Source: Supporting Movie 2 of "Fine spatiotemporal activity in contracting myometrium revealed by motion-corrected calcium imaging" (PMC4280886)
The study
The authors image slices of human myometrium (uterine smooth muscle), 200 µm thick, cut from biopsies taken at elective caesarean section at term, before labour. They write software that tracks local tissue movement so that calcium signals can be measured in tissue that changes position and brightness at the same time.

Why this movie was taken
It is the example dataset supplied for use with the authors' MATLAB code. It appears to be the unprocessed input. One greyscale panel shows a confocal view of a slice loaded with Fluo-4/AM, a dye that brightens when intracellular calcium rises. Slices contain bundles of myocytes separated by interstitial space; the paper says small cell bodies of about 15 µm radius were present in all datasets and served as tracking landmarks. Recordings in the study were made at 1 or 2 frames per second, with pixels of 1.0 to 4.5 µm; the values for this file, and whether any drug (oxytocin or nifedipine) was added, are not stated. No clock or scale bar is visible. About half the file's frames are repeats.

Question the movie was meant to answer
When and where does fluorescence change in the slice, and how, if at all, does the tissue move?

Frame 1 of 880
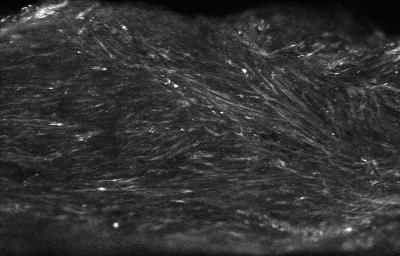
This slice of term human myometrium is a sheet of smooth muscle, in which long, thin myocytes lie side by side in bundles separated by interstitial space. The bundles run in several directions here: one fans obliquely through the middle of the slice and meets fibres lying nearly along the slice's length, so shortening in one bundle should drag its neighbours.

In myometrium generally, an action potential opens L-type calcium channels, with calcium release from internal stores adding to the rise. Calcium-bound calmodulin then activates myosin light-chain kinase, and the cell contracts. Gap junctions pass excitation between myocytes, so a bundle can fire together. Fluo-4 reports the calcium step, and displacement of the tissue reports the mechanical one. The recording tests when and where each occurs, although movement can itself alter the brightness at a fixed point.

Most myocytes are now dim and evenly so, with no bundle standing out as a whole, which suggests low calcium between contractions; a single frame cannot prove rest. The scattered compact bright bodies are probably rounded cells, perhaps damaged or non-muscle, holding more dye or calcium. They matter mainly as landmarks. The brighter patches at the cut edge may reflect injured cells or uneven dye loading.

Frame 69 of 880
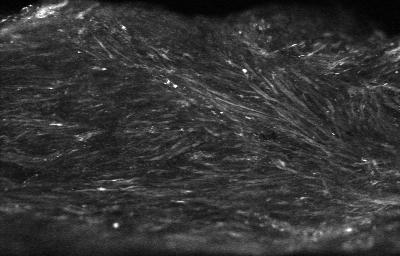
The myocytes stay almost quiet through this interval, but their calcium is probably already starting to creep up. Fluo-4 signal is flat at first, then over roughly the last fifteen frames rises by 2–4% in every bundle, most in the lengthwise fibres under the bright cut edge beside the fan's upper end. The change is too small to see by eye, yet it is shared and steady, so it is more than frame-to-frame flicker. The compact bright bodies keep their positions to within a very small shift, so no contraction is visible.

In myometrium generally, potassium channels keep the membrane negative enough between contractions that few L-type calcium channels open, while pumps and exchangers clear calcium from the cytosol. In strips of mouse myometrium, a slow depolarisation to threshold precedes each action potential (PMC4841602). A slow calcium creep would fit such a drift, though membrane potential is not recorded here. At the study's usual rates the interval probably covers about half a minute to a minute, short beside the minutes that often separate spontaneous contractions in term tissue. A steady Fluo-4 level cannot give the absolute calcium concentration.

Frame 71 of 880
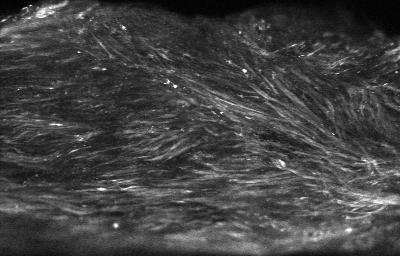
The myocytes have begun a steep calcium rise, and it has not yet reached every bundle. Fluo-4 signal is up by about half in the low lengthwise bundles and the star-like convergence and by over 40% in the curved strands, but by only a few per cent at the fan's upper end. Gaps between fibres stay dark and most compact bodies keep their brightness, so this is not a change in illumination.

Across the fan, the brightened part ends on a straight line that ignores the direction of the fibres. The image is built up line by line, so excitation probably swept through the tissue while it was being scanned, after the upper fan had been sampled. The exception is a group of lengthwise fibres under the bright cut edge, beside the fan's upper end: they had been sampled earlier still, yet are already about 30% brighter. They also led the slow creep before this rise, so excitation probably started or entered the field at that end. In human myometrium, initiation sites appear to be mobile rather than fixed (PMC13134432).

Spread across the slice within about one image is far too fast for a diffusing calcium wave and fits action potentials crossing gap junctions and opening L-type channels. The compact bodies have hardly moved, so calcium leads shortening, as expected when calmodulin binding and myosin phosphorylation must come before force.

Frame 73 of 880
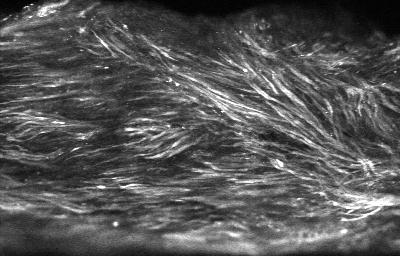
The calcium rise has strengthened sharply and now fills the whole slice, and shortening has begun. The upper and middle fan, which lagged, gains most and catches up; Fluo-4 signal also climbs along the lengthwise bundles and the curved strands where fibres converge. Many fibres previously lost in the background now stand out, while interstitial gaps stay dark. The compact bodies do not share the rise, and several dim, perhaps as contraction shifts them out of the focal plane, so the signal belongs to the muscle cells.

Those bodies now show movement: landmarks beside the fan's upper end and near the convergence have shifted toward each other, closing their separation by 1–2%. Opposing shifts indicate shortening rather than drift of the whole slice. Myosin cross-bridges are probably now cycling while L-type channels still admit calcium.

All bundles, whatever their direction, are bright within two frames of the onset, which supports electrical spread from the fibres by the cut edge that brightened first. Because tissue is moving, brightness at a fixed point now mixes calcium with displacement.

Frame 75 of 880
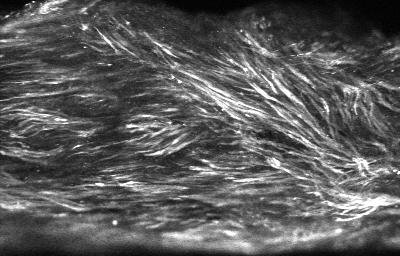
The muscle is now shortening at its fastest while its calcium is still high and rising. The upper end of the oblique fan and the star-like convergence move about 3% closer along the slice in this interval alone, but only about 2% closer in a straight line, because the whole end of the slice that bears the fan's upper end also swings toward the upper edge and steepens the fan. Displacement along the slice is largest near the convergence and almost nil midway, as expected when attached bundles pull inward from both sides. The sideways swing is shared by lengthwise fibres below the fan, so it is probably uneven pull or attachment turning that end rather than the fan acting alone.

Fluo-4 signal climbs further in the fan, the convergence and the neighbouring curved strands, while gaps between fibres stay dark. L-type channels are therefore probably still admitting calcium faster than pumps and exchangers remove it. Some of the gain could instead come from shortened cells packing more dye into each pixel, or from fibres moving into focus.

The differently oriented bundles stay bright together, so the slice is probably in one shared contraction. Force should keep building, because myosin phosphorylation and cross-bridge cycling lag behind calcium.

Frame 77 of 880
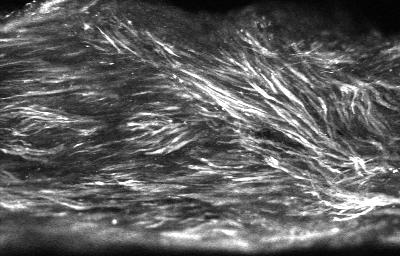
The myocytes are still shortening, but somewhat more slowly, and their calcium rise is levelling off over most of the slice. The star-like convergence and the upper end of the oblique fan draw together by nearly 2%, roughly three-quarters of the previous step. The convergence and the compact cells beyond it move inward farthest, while fibres midway along the slice barely shift, so the bundles are still pulling toward a common middle. The swing of the fan's upper end toward the upper edge nearly stops, but lengthwise fibres in the lower half keep moving up toward the middle.

Fluo-4 signal stays high in the fan and gains modestly in the convergence and nearby curved strands; the lowest lengthwise bundles show little further increase. Calcium entry is probably now nearly matched by removal, as L-type channels partly inactivate and pumps and exchangers work harder. The local gains could be dye-filled fibres crowding together or entering focus. Slower shortening need not mean falling force: resistance from stretched connective tissue and neighbouring bundles can brake movement while cross-bridges keep cycling.

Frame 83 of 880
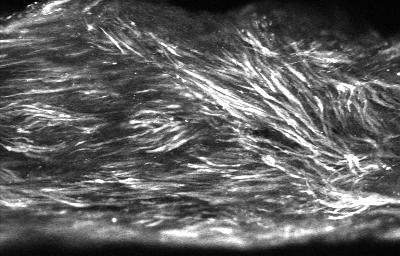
The muscle is still contracting as calcium reaches a plateau, though not in every bundle at once. Fluo-4 signal is nearly flat in the low lengthwise bundles, gains a few per cent in the convergence, and climbs by about another tenth in the middle fan, where crowding of shortened fibres or refocusing could account for part of it. The star-like convergence and the upper end of the fan draw together by roughly another 3–4%, spread over more frames and slowing toward the end. The convergence and the compact cells beyond it travel inward farthest, the lengthwise bundles at the opposite end move in to meet them, and fibres midway along the slice barely shift. A compact body near the lower edge scarcely moves along the slice but lifts toward the middle, while the upper fan starts to turn back from the upper edge: the slice is beginning to narrow.

In human term myometrium, action potentials can last many tens of seconds (PMC13134432); such sustained depolarisation, with entry balanced by removal, probably holds calcium up here. Raised calcium would keep myosin phosphorylated, so cross-bridges can continue to pull as tissue resistance grows. Dye or detector saturation could also flatten the signal.

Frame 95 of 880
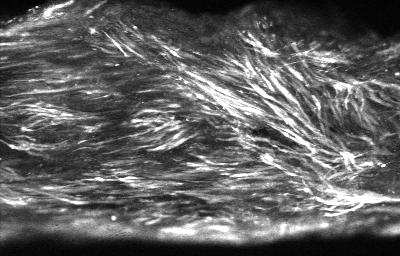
The myocytes are still shortening on a sustained calcium plateau, but more slowly. The star-like convergence and the upper end of the oblique fan draw together by about another 3%, which takes twice as many frames as the previous step of similar size. The lengthwise bundles at the opposite end keep moving inward while fibres midway along the slice stay almost still. The upper fan and the convergence also approach each other across the slice, as expected when obliquely set muscle shortens.

Fluo-4 signal stays high in every bundle, with no lasting loss. Around frame 93 it dips by about 2% in bundles of different orientation and recovers by frame 95, without any step in the movement. A dip shared by separate bundles is more likely a brief fall in calcium entry than a shift in focus, so relaxation has not begun.

Persistent L-type calcium entry probably still offsets removal and keeps myosin phosphorylated. The bundles are probably nearing a balance between cross-bridge pull and resistance from stretched matrix and attachments; slower cross-bridge cycling could also contribute. Displacement alone cannot separate these, because force is not measured.

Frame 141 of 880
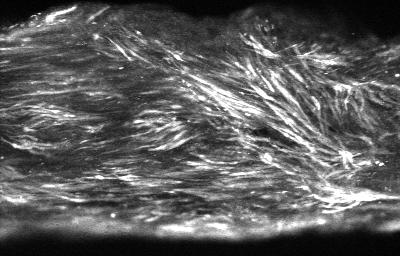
The myocytes hold their shortening, and still add to it slowly, while their calcium starts to ebb. The upper fan and the star-like convergence draw together by roughly another 3%, but over about four times as many frames as the previous 3%, and most of it comes early. The convergence itself barely moves now; the upper fan and nearby tissue edge do most of the travelling, inward across the slice, while a compact body near the lower edge moves slightly up to meet them. The slice is therefore narrowing as well as shortening, and if its volume is conserved it is probably thickening in depth. No landmark rebounds.

Fluo-4 signal slips by only about a tenth of its rise, and not smoothly. Early in the interval and again near frame 133, bundles of different orientation dip by 1–2% together and recover, with a steadier stretch between. Resting tissue varied several times less, and the bright cut edge does not follow. Human myometrial action potentials commonly carry repeated spikes (PMC13134432), so each recovery could be a fresh spike adding calcium; without a voltage record this is only a likely reading. The slow ebb probably means entry is waning relative to removal, although thickening, defocus or bleaching could also dim fibres. Slowly cycling cross-bridges can sustain contraction meanwhile.

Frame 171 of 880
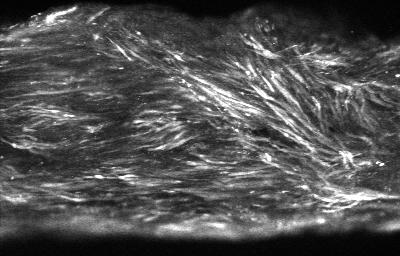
The myocytes are losing calcium while the muscle stays shortened. For most of the interval the plateau only sags, still broken by shared 1–2% dips and recoveries, which may be repeated spikes. Then, in the last few frames, Fluo-4 signal drops by about a tenth in the fan, the lengthwise bundles and the curved strands by the lower convergence together, though many fibres still stand out. The star-like convergence, upper fan and mid-slice landmarks hardly move, so in-plane displacement cannot explain the dimming. The bright strip at the upper cut edge keeps its signal, which argues against general bleaching. A compact body near the lower edge fades almost from view, however, perhaps by leaving the focal plane, so some depth movement may contribute.

The late, shared fall suggests that spiking has stopped and the action-potential plateau is ending: as the membranes repolarise, L-type channels close, and pumps and exchangers outpace the remaining entry. Shortening now outlasts peak calcium, just as it lagged the rise. In smooth muscle generally, myosin phosphatase must first dephosphorylate the light chains, and attached cross-bridges detach slowly. No landmark visibly recoils, so mechanical relaxation has yet to show.

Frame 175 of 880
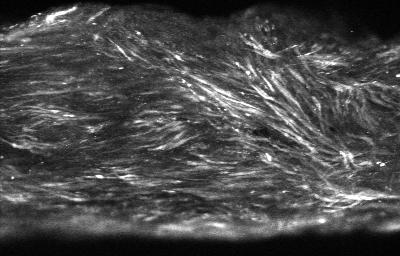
The myocytes are now clearing calcium faster: within a few acquired frames, Fluo-4 signal drops along the fan, the lengthwise bundles and the curved strands of the lower convergence, and the haze of fibres between them darkens too. The compact bodies and the bright strip at the upper cut edge stay bright, so the loss belongs to the muscle and is too quick and selective for bleaching. Differently oriented bundles dim together, much as they brightened together, which fits coupled cells repolarising at nearly the same time. L-type channels have probably closed, leaving calcium pumps and sodium–calcium exchange largely unopposed.

The muscle remains shortened. The star-like convergence and the compact cells beyond it may have edged outward while the upper fan stays put, but the shift is barely measurable, so it is at most a first hint of recoil. Myosin phosphatase and cross-bridge detachment probably still lag the calcium fall.

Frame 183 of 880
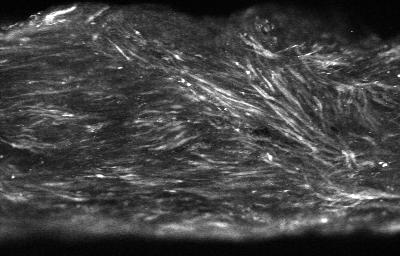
The muscle has begun to relax mechanically while its calcium keeps falling. The star-like convergence and the compact cells beyond it move outward, the upper fan edges the opposite way, and their separation grows by about 1% over a few acquired frames. Opposing shifts mean lengthening rather than drift, confirming the recoil only hinted at before. The convergence side travels most, as it did during shortening, so the tissue is probably freest to move there.

Fluo-4 signal drops further along the fan, the lengthwise bundles and the lower convergence, while many compact bodies stay bright and some mid-fan ones look sharper, perhaps as surrounding fibres dim or the bodies return to focus.

Lengthening after the calcium decline is well under way fits myosin phosphatase now outpacing light-chain kinase, so cross-bridges detach faster than they are renewed. Smooth muscle cannot actively push itself longer; stretched matrix and attachments probably pull it back. Most of the shortening remains, so relaxation is only beginning.

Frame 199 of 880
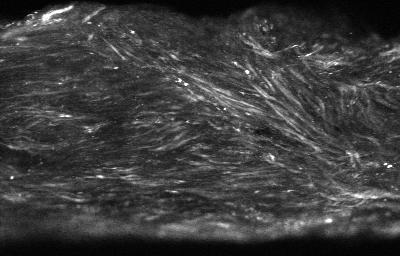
The muscle is now clearly relaxing as calcium drains more slowly from its cells. The star-like convergence and the upper fan separate by roughly another 3% at a fairly even pace. This is faster than the first recoil but far slower than the initial shortening. Compact cells beyond the convergence and a body near the lower edge move outward with it, while the upper fan travels the opposite way and mid-slice landmarks hardly move. Some low lengthwise fibres also stay put, so lengthening is uneven. It runs mainly along the slice, with little sign yet that the slice is regaining its width.

Fluo-4 signal fades further in the fan, convergence and lengthwise bundles, though many fibres still stand out and mid-fan compact bodies stay bright. Pumps and exchangers probably slow as calcium nears rest. The steady pace suggests that light-chain dephosphorylation and cross-bridge detachment, rather than calcium removal alone, limit relaxation, although viscous drag in the matrix could do the same.

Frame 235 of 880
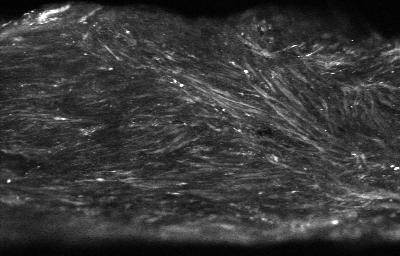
The muscle keeps relaxing, now at a slowing pace, and its calcium is close to settling. The star-like convergence and the upper fan draw apart by roughly another 4%, over more than twice as many acquired frames as the previous 3%. Both ends of the slice move outward while bodies in mid-slice scarcely shift. Landmarks in the lower half also slide toward the lower edge while the upper edge stays nearly still, so the slice is beginning to regain width.

Fluo-4 signal fades only modestly further in the convergence and fan. Small bright bodies reappear beside the lower fan, probably returning to the focal plane as the tissue thins; they need not be newly active cells.

Lengthening while calcium changes little suggests that myosin dephosphorylation and passive recoil now set the pace. Recoil probably slows as the matrix gives up its stored strain, though a remaining pool of slowly detaching cross-bridges could brake it too.

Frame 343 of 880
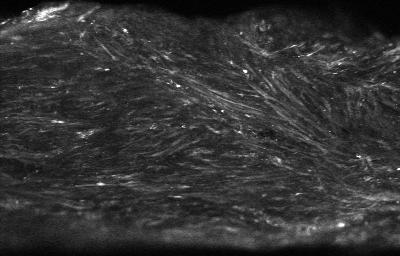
The muscle is in the slow tail of relaxation, lengthening ever more gradually while the last of its calcium rise is cleared. The star-like convergence and the upper fan separate by roughly another 3%, but over three times as many frames as the previous 4%, with most of the movement early. Compact bodies near both ends are carried out of view, or nearly so, as mid-slice landmarks shift little. Bodies along the lower edge descend while the upper fan rises slightly, so the slice continues to regain width.

Fluo-4 signal keeps falling in the fan and the convergence alike, by about 15% in each, and near the end the slice as a whole is back at the level it had before the contraction. No bundle brightens as a whole, so there is no sign of another shared action potential. Pumps and exchangers are probably finishing slowly as calcium nears rest, although slow loss of dye or focus could add to the fade.

The decelerating recoil fits a viscoelastic matrix giving up its last stored strain against a shrinking pool of attached cross-bridges; displacement cannot separate the two. About three-quarters of the shortening along the fan has now been recovered.

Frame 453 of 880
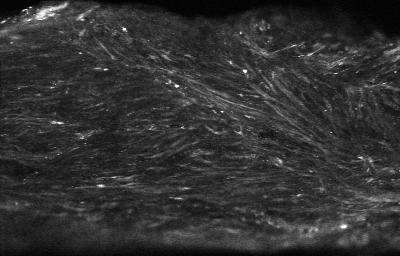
The muscle is almost fully settled and its calcium stays low, with only a slow lengthening creep remaining. The star-like convergence and the upper fan separate by only about 1%, against roughly 3% over a similar number of frames before. The compact body near the lower edge moves outward and downward while the upper fan rises slightly, so the slice is still regaining a little width.

Fluo-4 signal fades by a further 3–7% in the fan, lengthwise bundles and convergence, to slightly below its level before the contraction, and no bundle brightens as a whole. This could be calcium settling a little lower after the contraction than before it, but gradual dye loss, bleaching or a shift in focus would look the same.

Repolarised membranes are probably keeping most L-type channels closed, with pumps and exchangers holding calcium down. Movement this slow fits viscoelastic creep of the matrix, perhaps with a few cross-bridges still detaching. The coupled cells appear to be back in the quiet interval between contractions.

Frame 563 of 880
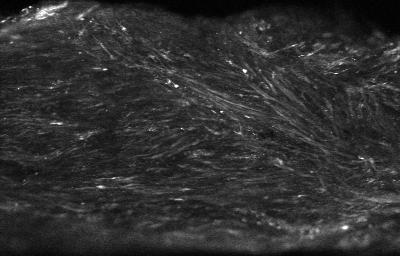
The muscle is now in its resting interval, with calcium low and the lengthening creep nearly spent. The star-like convergence and the upper fan separate by well under 1%, less than in the previous, equally long interval. Bodies throughout the lower half still slide slightly toward the lower edge, and those beyond the convergence outward, while landmarks midway along the slice barely shift. This dwindling movement fits the last viscoelastic creep of the matrix; any cross-bridges still attached are probably too few to matter much.

No bundle brightens as a whole, so no shared action potential has followed. Fluo-4 signal slips by another 2–3% across the slice, and fan fibres and curved strands soften slightly together, which fits slow dye loss, bleaching or settling in depth more than any new calcium event.

Since lengthening slowed, this quiet has probably lasted some two to four minutes at the study's usual frame rates. In myometrium generally, potassium currents hold the membrane below firing threshold between contractions, until depolarisation somewhere in the coupled network starts the next one. No such trigger is visible yet.

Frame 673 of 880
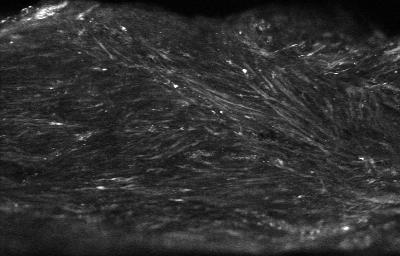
The myocytes remain in their resting interval, and the lengthening creep has faded further without quite ending. The star-like convergence and the upper fan separate by only about 0.3%, but bodies throughout the lower half still slide slightly toward the lower edge, so the slice is mainly regaining the last of its width. The passive matrix is therefore probably close to its resting shape, with little active cross-bridge pull left.

Fluo-4 signal is almost steady along the fan, the lengthwise bundles and the curved strands below the convergence, slipping by about 1%, with no shared rise. A few mid-slice compact bodies fade slowly; one beside the bright mid-fan landmark loses about a third of its brightness while its neighbours hold theirs. Such slow, local changes fit small depth shifts better than excitation, which earlier lit differently oriented bundles together within a few frames.

The membranes are probably still below firing threshold, with pumps and exchangers balancing a small calcium leak.

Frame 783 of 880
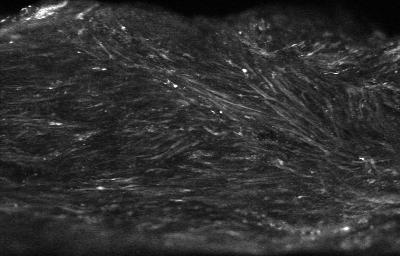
The myocytes are still at rest: the fan and the star-like convergence keep their separation to within about 0.3%, and the lower half creeps toward the lower edge by about half as much as in the previous, equally long interval. The lengthening is therefore almost, but not quite, finished. Fluo-4 signal stays low and level along the fan and lengthwise bundles with no shared rise, so no new action potential has recruited the network. The membranes probably remain below firing threshold, with calcium leak and removal in balance.

The changes are local. A compact body beside the bright mid-fan landmark brightens early, peaks near frame 737 and is dimming again by the end; a beaded row of spots nearby fades slowly; and a short curved fibre below the fan brightens late. Neighbouring myocytes do not join in. Slow settling in depth could explain all three. In similar slices of human myometrium a small proportion of cells show low-amplitude calcium oscillations between contractions that do not spread (PMC4503816), so the late brightening of the single curved fibre could instead be such an event.

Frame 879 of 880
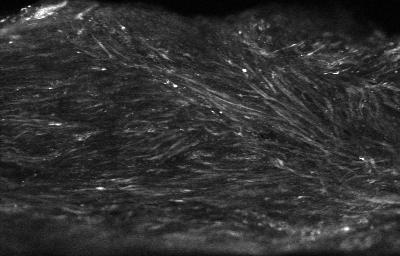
The myocytes stay at rest for most of this interval, then begin a slow, shared calcium rise near its end. Over roughly the last fifteen to twenty frames Fluo-4 signal climbs, ever faster, by 2–4% in the fan, the lengthwise bundles and the curved strands, while most compact bodies do not brighten with them. Landmarks hold their positions throughout, so no shortening has started. The short curved fibre below the fan fades back by itself before this rise.

In size, pace and spread the rise resembles the slow creep that preceded the first contraction; it does not resemble the steep onset that followed, when signal jumped by about half in some bundles. Membranes are therefore probably drifting toward threshold, with a few more L-type channels opening. In strips of mouse myometrium a slow depolarisation precedes each action potential (PMC4841602). The fibres under the cut edge, which led the first time, do not stand out now, but the change is small enough that a different starting point is only a possibility.

The gap since the first rise would be roughly seven to thirteen minutes at the study's usual rates, plausible for recurring contractions in term myometrium. The recording ends before a full transient or shortening could confirm it.

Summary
Myocytes in this slice work as a coupled network. In myometrium generally, action potentials cross gap junctions and open L-type channels, and calcium activates myosin. Fluo-4 reports the calcium, and landmark movement reports the shortening. The file has no clock. The companion movie of the same episode shows a new image at every frame, so at 1–2 frames per second the 880 frames would span roughly 7–15 minutes.

The muscle was quiet at first, with a slow 2–4% calcium creep in the last frames before onset. At frame 71 calcium rose steeply, led by fibres under the cut edge beside the fan's upper end, and by frame 73 it filled the slice. Shortening was clear by frame 73, and calcium reached 90% of its rise by frame 77, then held a plateau broken by small shared fluctuations. Shortening reached 90% of its maximum by about frame 107. Calcium ebbed slowly, fell sharply after about frame 167 and was half gone by frame 175. Lengthening was clear by frame 183 and slowed through the rest of the movie, as detaching cross-bridges and matrix recoil probably returned the tissue almost to its starting length. Over about the last fifteen to twenty frames a slow shared calcium rise of 2–4% began again, like the creep before the first contraction; absolute brightness stayed slightly below frame 1, and a second contraction remains unconfirmed.

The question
The movie answers this largely, but not fully. Fluorescence rises along myocytes in all bundles (frames 71–77), stays high, then falls, fastest between about frames 167 and 183, and is back at its pre-contraction level by about frame 340. The tissue shortens inward from both ends by about 14% between upper fan and convergence, narrows, and returns to within about 1% by frame 879. Movement along the slice is least midway. Early on, the end bearing the fan's upper end also swings toward the upper edge and then back, so the fan steepens while it shortens. Calcium leads movement at both onset and relaxation. Excitation probably began at, or entered from, the fibres beside the cut edge, and crossed the slice within about one image. True calcium amplitude, depth movement and any drug effect remain unresolved, because brightness mixes with displacement, focus and some saturation.

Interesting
1. Length lags calcium, far more in relaxation than in contraction. Half the calcium rise is reached by frame 73 and half the shortening by frame 81; calcium is half gone by frame 175 but half the length returns only at about frame 229. This could mean delayed myosin dephosphorylation, slow cross-bridge detachment or matrix viscosity. I am confident of the lag, not the mechanism. Test: record force and ratiometric calcium, with phosphatase inhibition.

2. The plateau flickers by 1–2% in differently oriented bundles together, several times more than resting tissue, and the same flicker appears in the companion movie. Human myometrial action potentials commonly carry repeated spikes (PMC13134432), so these may be spikes seen through Fluo-4. I have moderate confidence. Test: faster imaging with a voltage dye or microelectrode.

3. A slow, shared calcium creep precedes the first onset and returns at the end. It may report membranes drifting toward threshold. I am confident of the creep, less of its meaning. Test: a longer recording with membrane potential.

4. One compact body near the lower edge fades between about frames 141 and 183 and never returns, although its neighbours do. It may have detached, lost dye or settled out of focus. The loss is certain, the cause unknown. Test: z-stacks with viability and cell-type markers.

